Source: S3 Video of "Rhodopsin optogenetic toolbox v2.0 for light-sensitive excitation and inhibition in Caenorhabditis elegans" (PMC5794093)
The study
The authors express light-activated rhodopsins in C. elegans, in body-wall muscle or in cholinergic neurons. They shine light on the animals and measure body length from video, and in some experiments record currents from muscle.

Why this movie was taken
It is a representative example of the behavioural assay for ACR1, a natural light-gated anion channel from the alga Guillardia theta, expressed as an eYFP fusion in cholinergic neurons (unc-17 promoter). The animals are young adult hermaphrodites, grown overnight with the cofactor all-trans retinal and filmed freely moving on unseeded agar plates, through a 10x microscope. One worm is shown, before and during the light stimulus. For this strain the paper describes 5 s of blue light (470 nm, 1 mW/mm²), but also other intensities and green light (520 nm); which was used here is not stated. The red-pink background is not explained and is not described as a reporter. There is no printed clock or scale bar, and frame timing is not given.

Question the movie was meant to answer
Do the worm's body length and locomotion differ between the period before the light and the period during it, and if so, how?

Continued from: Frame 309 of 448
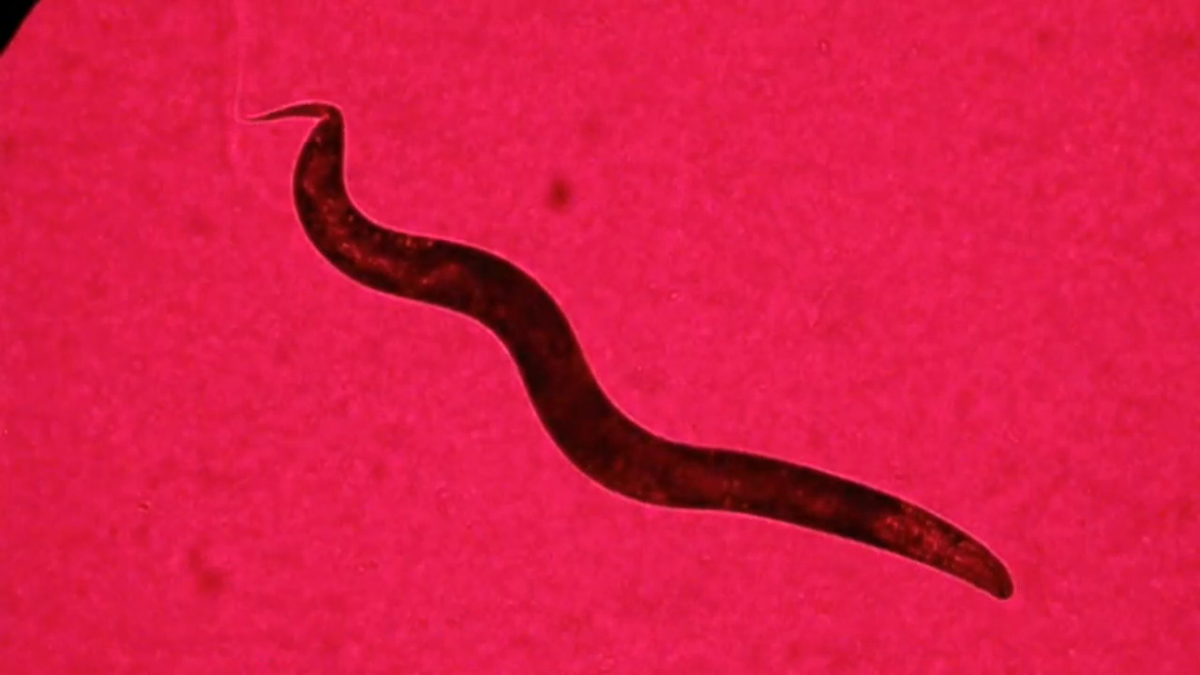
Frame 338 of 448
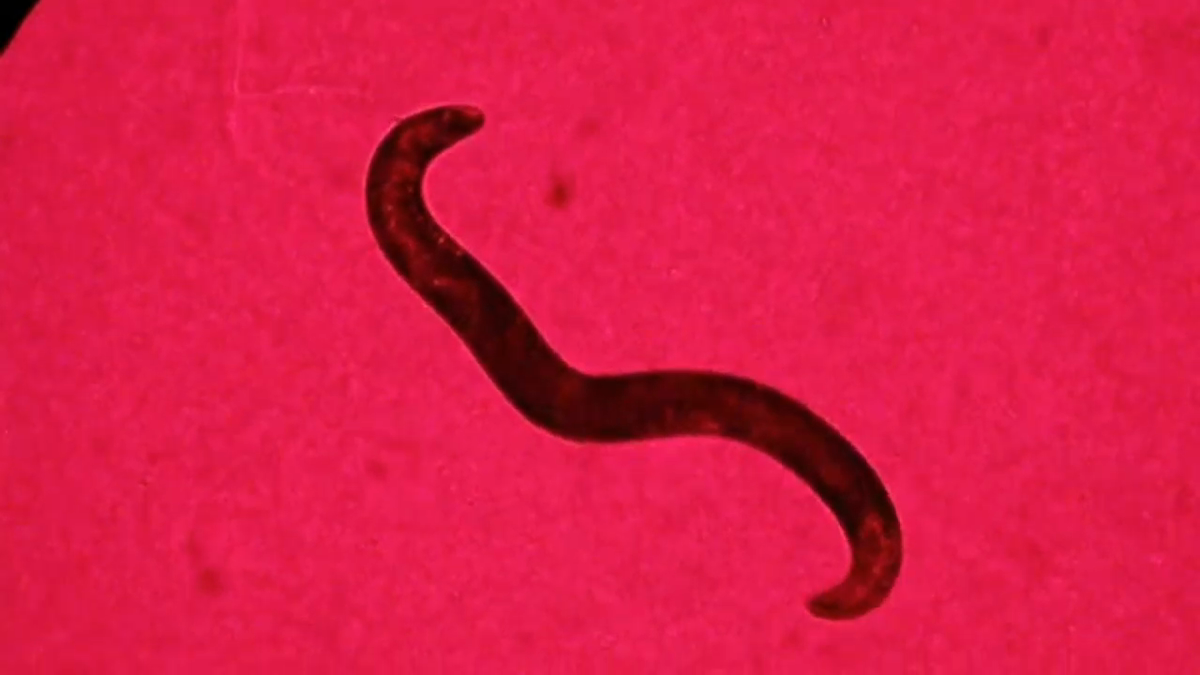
With the light now marked off, the motor circuit regains muscle tone and strong bending within a few frames. ACR1 channels close soon after illumination ends, so the cholinergic neurons can probably fire and drive muscle again. The head, nearly straight at first, soon hooks at its tip, then curls tightly as the curve widens into the neck. Head motor neurons are therefore probably contracting one side while the other yields.

The front gives up all its lengthening, and head tip to tail base along the midline shortens by about 5%, to about 4% below its pre-light length. Muscle tone has therefore returned and may briefly overshoot, perhaps as a rebound from inhibition, though the tight head curl makes the exact figure less certain.

The mid-body bend deepens by about half and moves tailward through the tissue by nearly two body widths, while mid-rear tissue slides headward by about a third of one. A forward wave is therefore already under way there, probably through B-type neurons. At the rear, the tail-base curl mostly holds and spreads only slightly headward as the opposing bend ahead of it fades. The tail base moves toward the head over agar that is still for most of the interval, its whip trailing folded and then hidden against the body. This draws both ends together rather than making a reversal.

The line left on the agar confirms that it was a track.

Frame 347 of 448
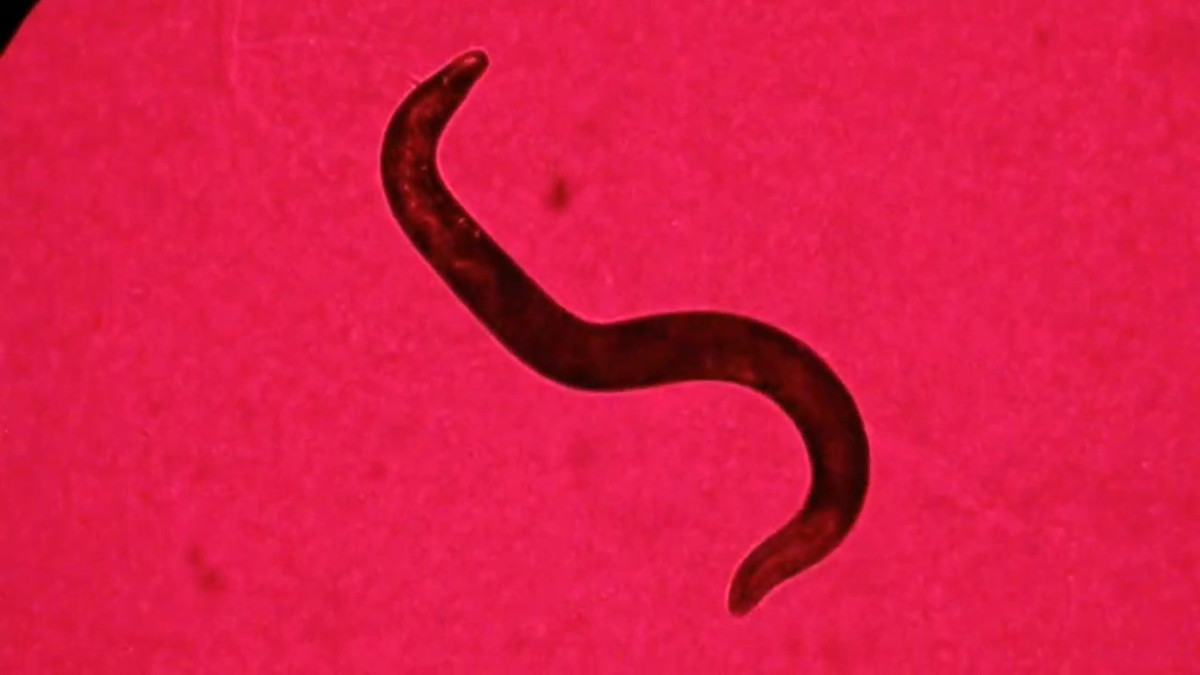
The motor circuit now shows clear forward crawling soon after the light went off. The head's tight hook opens quickly and the tip extends, then swings slightly to the other side, starting a new bend. Head motor neurons are probably switching drive to the opposing muscles. The old head curve now lies farther back, behind the pharynx, and is broader, so it is passing tailward, as expected when B-type cholinergic neurons recruit successive muscle cells.

Most of the upward shift is plate movement. Measured against the agar track, the head advances by about a body width, the rear tissue patch moves headward by roughly half of one, and the tail-base curl loosens as it is drawn along. The mid-body bend stays nearly in place.

This needs phasic acetylcholine release along the body, so ACR1 silencing was probably reversible and left the circuit intact. The tail whip is not resolved, but along the midline head tip to tail base recovers from its brief minimum to about 2% below the pre-light baseline, so the lengthening seen under light is gone.

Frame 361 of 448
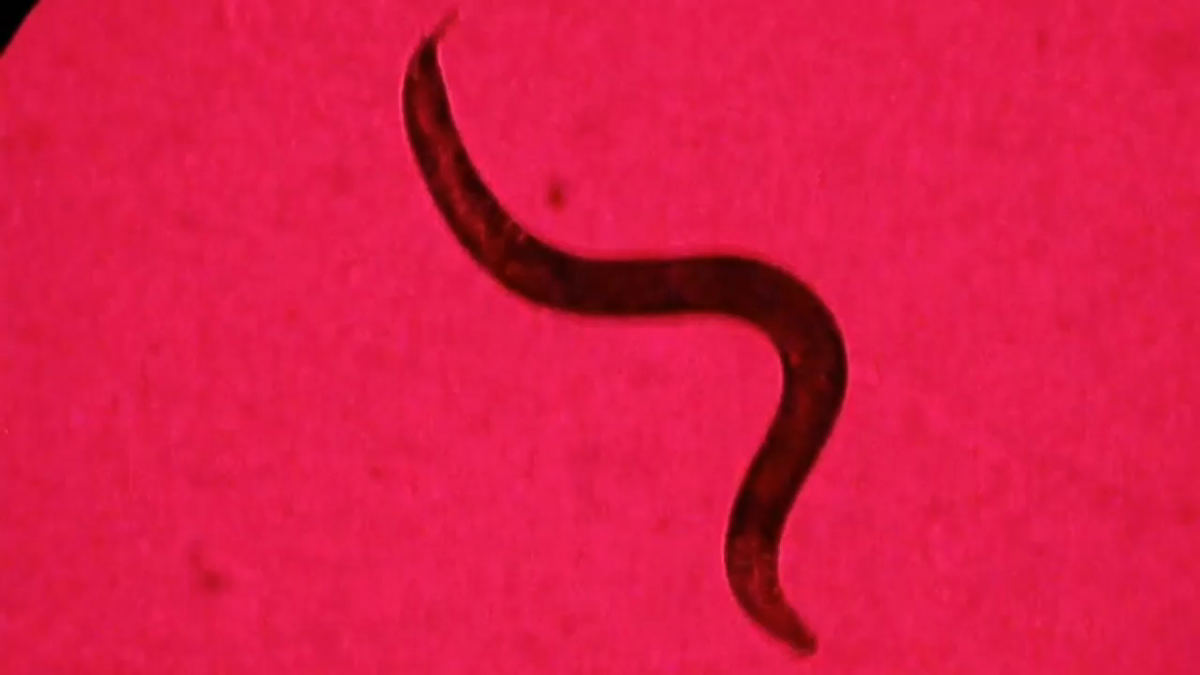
The motor circuit has restored the full forward wave, now with head and tail moving together, which strengthens the case that ACR1 silencing was reversible. The small head swing begun in the last note grows steadily into a definite bend in the neck. Head motor neurons are probably driving the muscles on the new side while the opposite muscles yield. The former head curve, just behind the pharynx earlier, now lies nearer mid-body, as expected when B-type cholinergic neurons pass contraction from one muscle region to the next.

Toward the tail, the curl opens as the tail base is drawn along, and the speckled internal tissue moves into the bend ahead of it. The plate shifts the opposite way to the head's advance, so the worm's progress over the agar exceeds what its position suggests.

The thin tail whip reappears beyond the tail base, so both ends are in view. Before the late blur, which makes the body look slimmer, head tip to tail base stays about 2% below the pre-light baseline, so working muscle tone has been kept.

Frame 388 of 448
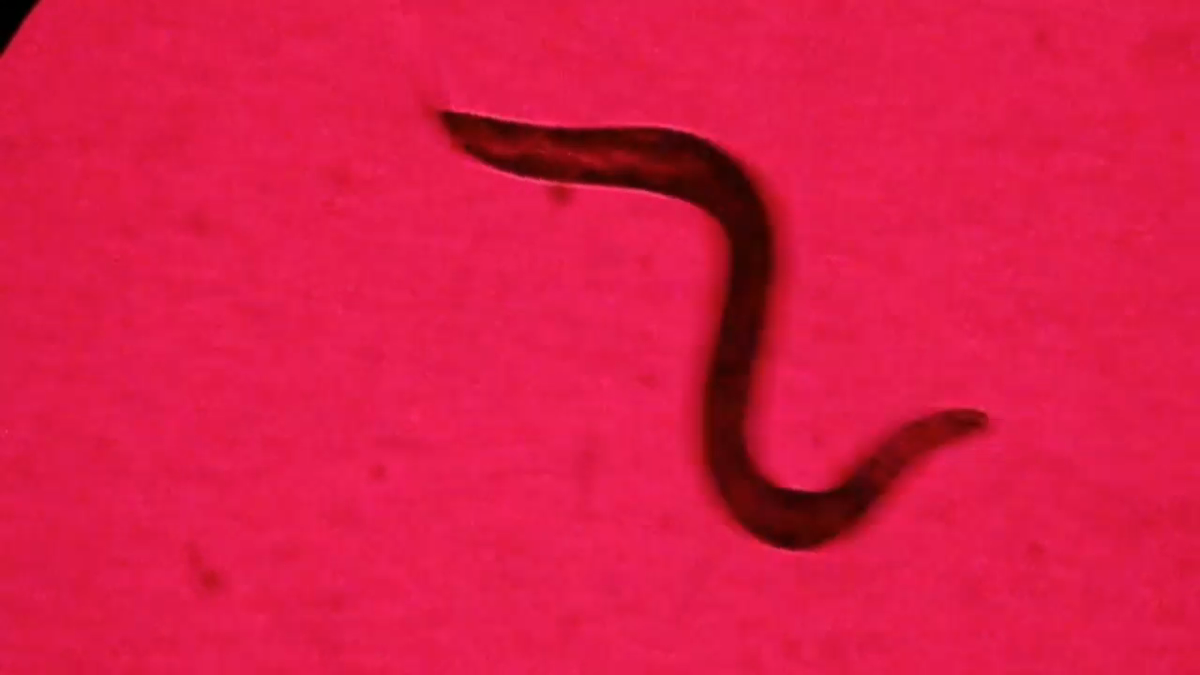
The worm's motor circuit is sustaining forward crawling, so the rhythm has outlasted its restart. The head curls on into the turn begun in the last note, and the neck bend deepens. Near the end, the tip flattens and starts back the other way, probably as head motor neurons switch drive to the opposing muscles.

Behind it, the mid-body bend now lies much nearer the tail, and the earlier rear bend has been lost as the tail base straightens. Muscles are therefore contracting and yielding in sequence along the whole body, consistent with B-type neurons relaying the wave. While the plate is nearly still, the pale rear tissue and the front both advance by about one body width and the tail whip is drawn after them, so this is real progress.

Such coordination suggests ACR1 left no obvious lasting defect in acetylcholine release. The wave in fact runs somewhat faster than before the light, by roughly a quarter to a third per frame, and the bends are deeper, as if drive were raised, though one worm cannot show that the light caused this. Just before the final plate motion and blur, which cause the last apparent slimming, the body is 2–3% shorter than the pre-light baseline.

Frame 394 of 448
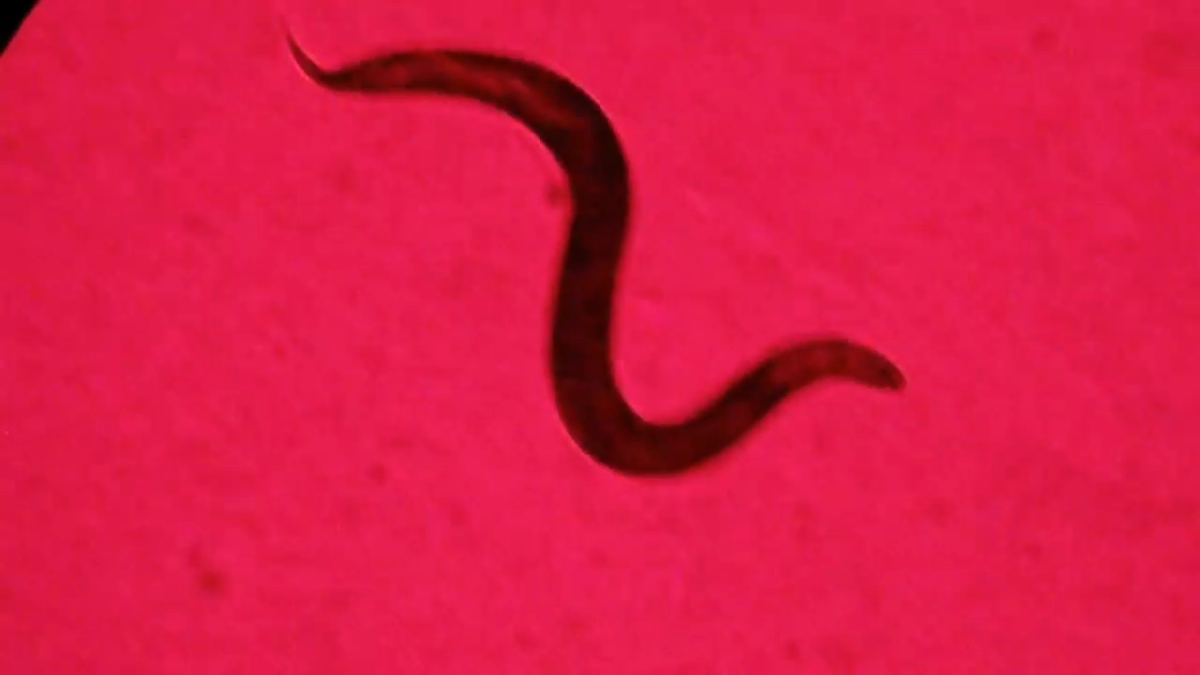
The motor circuit keeps the forward wave running, and the head reversal that was just starting in the last note is now a definite bend. The tip dips steadily toward the new side while the neck behind it still curves the old way. Head motor neurons are therefore probably exciting one set of muscles as the opposing set yields.

Most of the sideways shift is plate movement, since the optical specks stay fixed. Measured against the two main bends, the head advances by about a body width and the tail base by somewhat less. Both bends thus move tailward along the body, as expected if B-type neurons are recruiting successive muscle cells. The rear, almost straight before, now arches as it is drawn into the bend ahead.

The body regains much of its thickness as focus sharpens, supporting blur as the cause of the earlier slimming. Focus is not fully back, however, so the body still looks about a tenth too thin and this frame says little about its length or muscle tone.

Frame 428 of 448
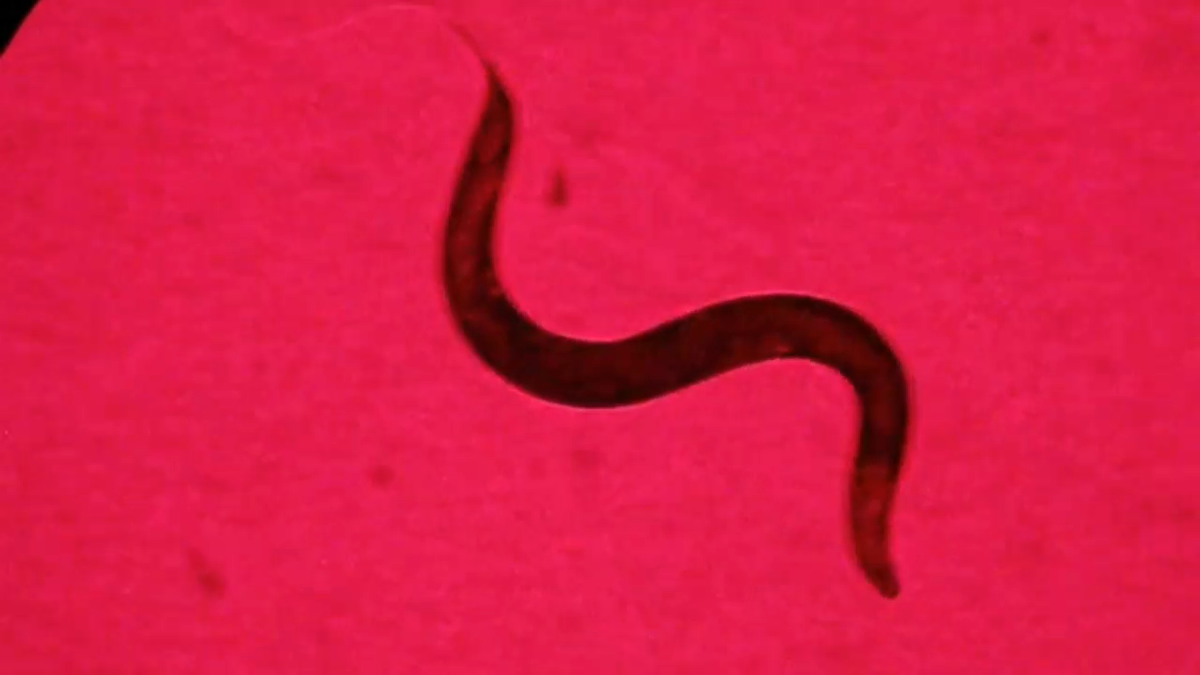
The motor circuit completes another stretch of coordinated forward crawling, with no renewed arrest after the light. The head first extends, then curls past the neck into the turn that was just starting in the last note, and that turn widens into a full anterior bend behind the pharynx. Late on, the tip straightens and flicks the other way, so head motor neurons have probably already switched drive to the opposing muscles.

During the stretch in which the agar lies nearly still, the bends barely move over the plate. The body slides along its own path by nearly three body widths, the pale rear tissue passes down into the mid-body bend, and the old rear bend runs out at the tail. The tail is drawn along close to the path ahead of it. Little slip and steady relay fit B-type neurons recruiting muscle in sequence, with stretch feedback a likely but untested contributor.

Locomotion therefore looks recovered. While the image is sharp, head tip to tail base along the midline stays 1–2% below the pre-light baseline, so the light-phase lengthening has not returned. The tail whip now merges with the track, and the final slimming again comes with blur.

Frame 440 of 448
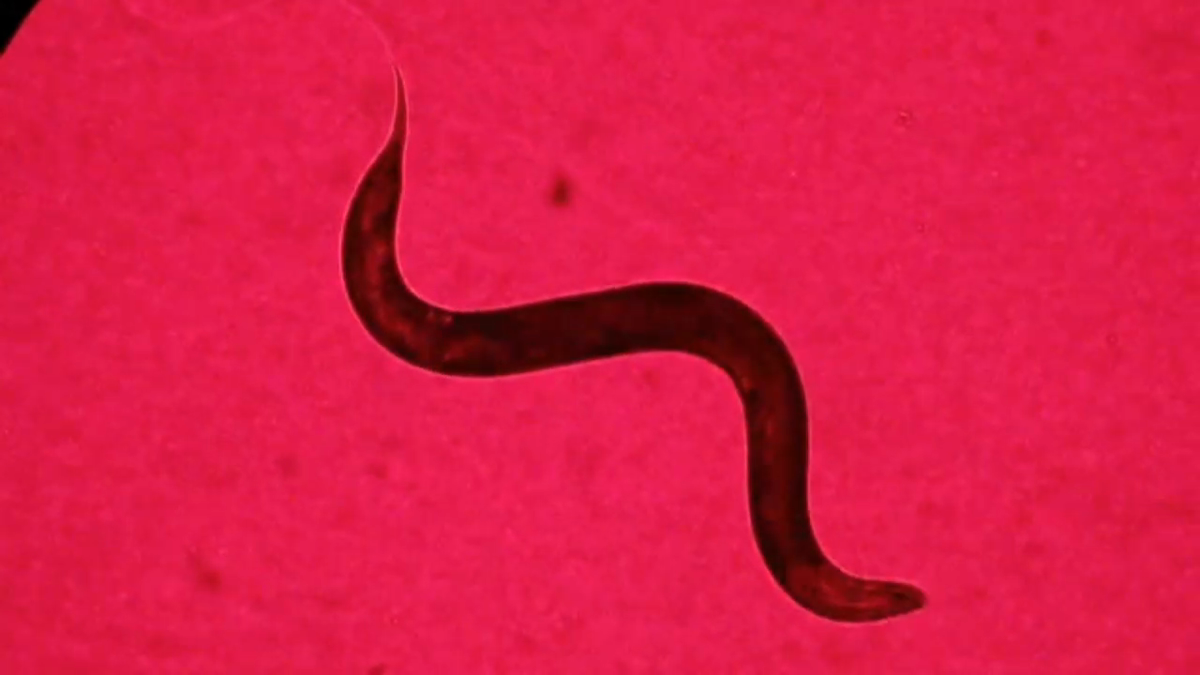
The worm's motor circuit is still driving the forward wave, and the head flick that was just starting in the last note has grown into a full turn. The tip swings steadily outward until the pharyngeal region lies almost at right angles to the neck. The boundary between the paler pharynx and dark gut then reaches this curve, so the bend already extends to the front of the intestine. Head motor neurons are probably holding excitation on one side, with B-type neurons beginning to relay it.

Most of the whole-body sideways shift is plate movement. Measured against the two older bends, the head advances by nearly two body widths and the tail base by about one, as the tail is drawn into the rear curve.

This adds another half-cycle of normal alternation after the light. Sharper focus again restores body thickness, and the whip is clearer, though its tip grades into the track. Up to the tail base, the midline is still about 2% below its pre-light length, so muscle tone is steady.

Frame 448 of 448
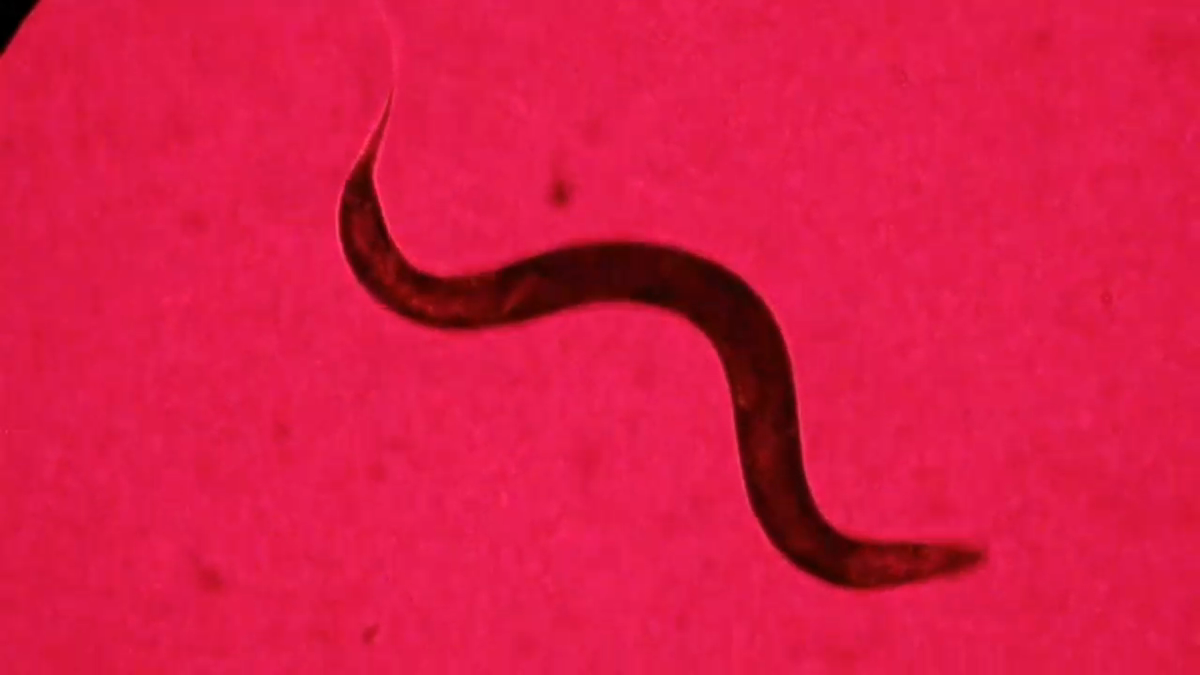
The worm ends the movie in coordinated forward crawling, with its cholinergic circuit still relaying the wave from head to tail. The pharyngeal region extends out of the turn described in the last note, and the front of the gut feeds into it, so that turn is now a neck bend held by more posterior muscle. B-type neurons are probably recruiting those cells in sequence.

The late upward shift is mostly plate movement, since an agar spot moves with the body. Corrected for this, the head, pale rear tissue and tail base each advance by about a body width, while the rear and neck bends stay nearly fixed on the agar, so slip is small. The last slimming again comes with blur.

Overall, the movie shows crawling, then arrest with about 5% lengthening at light onset. The front stayed long for as long as the light was marked on, while the rear shortened and later bent. Tone and forward crawling returned within about 40 frames of the mark disappearing. This fits reversible ACR1 silencing of acetylcholine release, with an additional, probably independent, posterior contraction during the light.

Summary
Cholinergic motor neurons excite body-wall muscle on one side while GABA neurons, which they drive, relax the other. Relaying this pattern tailward moves the worm forward, and basal acetylcholine keeps the muscles partly contracted. The movie gives no clock, so times are frame numbers; if the light lasted the 5 s described for this strain, the 152 marked frames mean about 30 frames per second.

Until about frame 150 the worm crawled head first, with alternating head swings and bends passing tailward. "Light on" was shown from frame 154 to 305. From about two frames before the label, the head curl opened, the bends flattened, the wave stopped and the body lengthened, probably because light-opened ACR1 silenced cholinergic neurons and muscle on both sides lost drive. The front stayed long and nearly still to the end of the light. The rear fifth instead drew together from about frame 175 to 220, held, and from about 260 partly re-extended and bent. From 306 the body shortened, the head curled and the mid-body bend moved tailward; forward crawling was clear by 347 and continued to 448.

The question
Locomotion: yes, it differs clearly. The worm crawled before light, then lost head swings and the travelling wave during it. Rear bending returned before the mark disappeared, so paralysis was not complete throughout. Recovery within about 40 frames of light-off supports a light-dependent effect.

Body length: yes. Head tip to tail base along the midline rose about 5% above a baseline that varied by about 1%, peaking some 15 frames after the mark appeared. It then returned to baseline by frame 220, because the rear shortened by nearly 20% while the front stayed 8–9% longer until light-off. After the light the body was about 4% shorter than baseline for a moment, then about 2% shorter. Other work finds elongation with ACR1 in all cholinergic neurons (PMC6173582), about 5% elongation with it in neurons, and no paralysis without retinal (PMC6536681). One worm without its own no-retinal control cannot prove that ACR1 is the cause here.

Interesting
1. Under light the rear shortened with little bending (175–220), then bent (from 260), while the front stayed slack. This resembles the posterior contraction of defecation, which intestinal protons can trigger in muscle without a motor neuron and which, in larvae, relaxes into a posterior bend (PMC4657007). The shortening is clear, the cause a guess: no expulsion is seen, the plate had no food, and posterior motor neurons may have escaped inhibition. Test it with intestinal calcium imaging, with *pbo-5* mutants, and by timing light against the defecation cycle.

2. After light, the body briefly became shorter than before, and crawling was roughly a third faster per frame with bends about a quarter deeper. Released neurons may rebound, or the worm may be escaping; an anterior defecation contraction could add to the first shortening. The measurements are from one worm. Test it with muscle calcium imaging after light pulses of different lengths, with no-retinal controls.

3. The paralysed worm kept shallow bends throughout the light. Surface film and friction may hold a slack body, or residual muscle tone may remain. The persistence is clear; the cause is open. Compare muscle calcium and settling on agar and in liquid, including worms with muscle directly silenced.

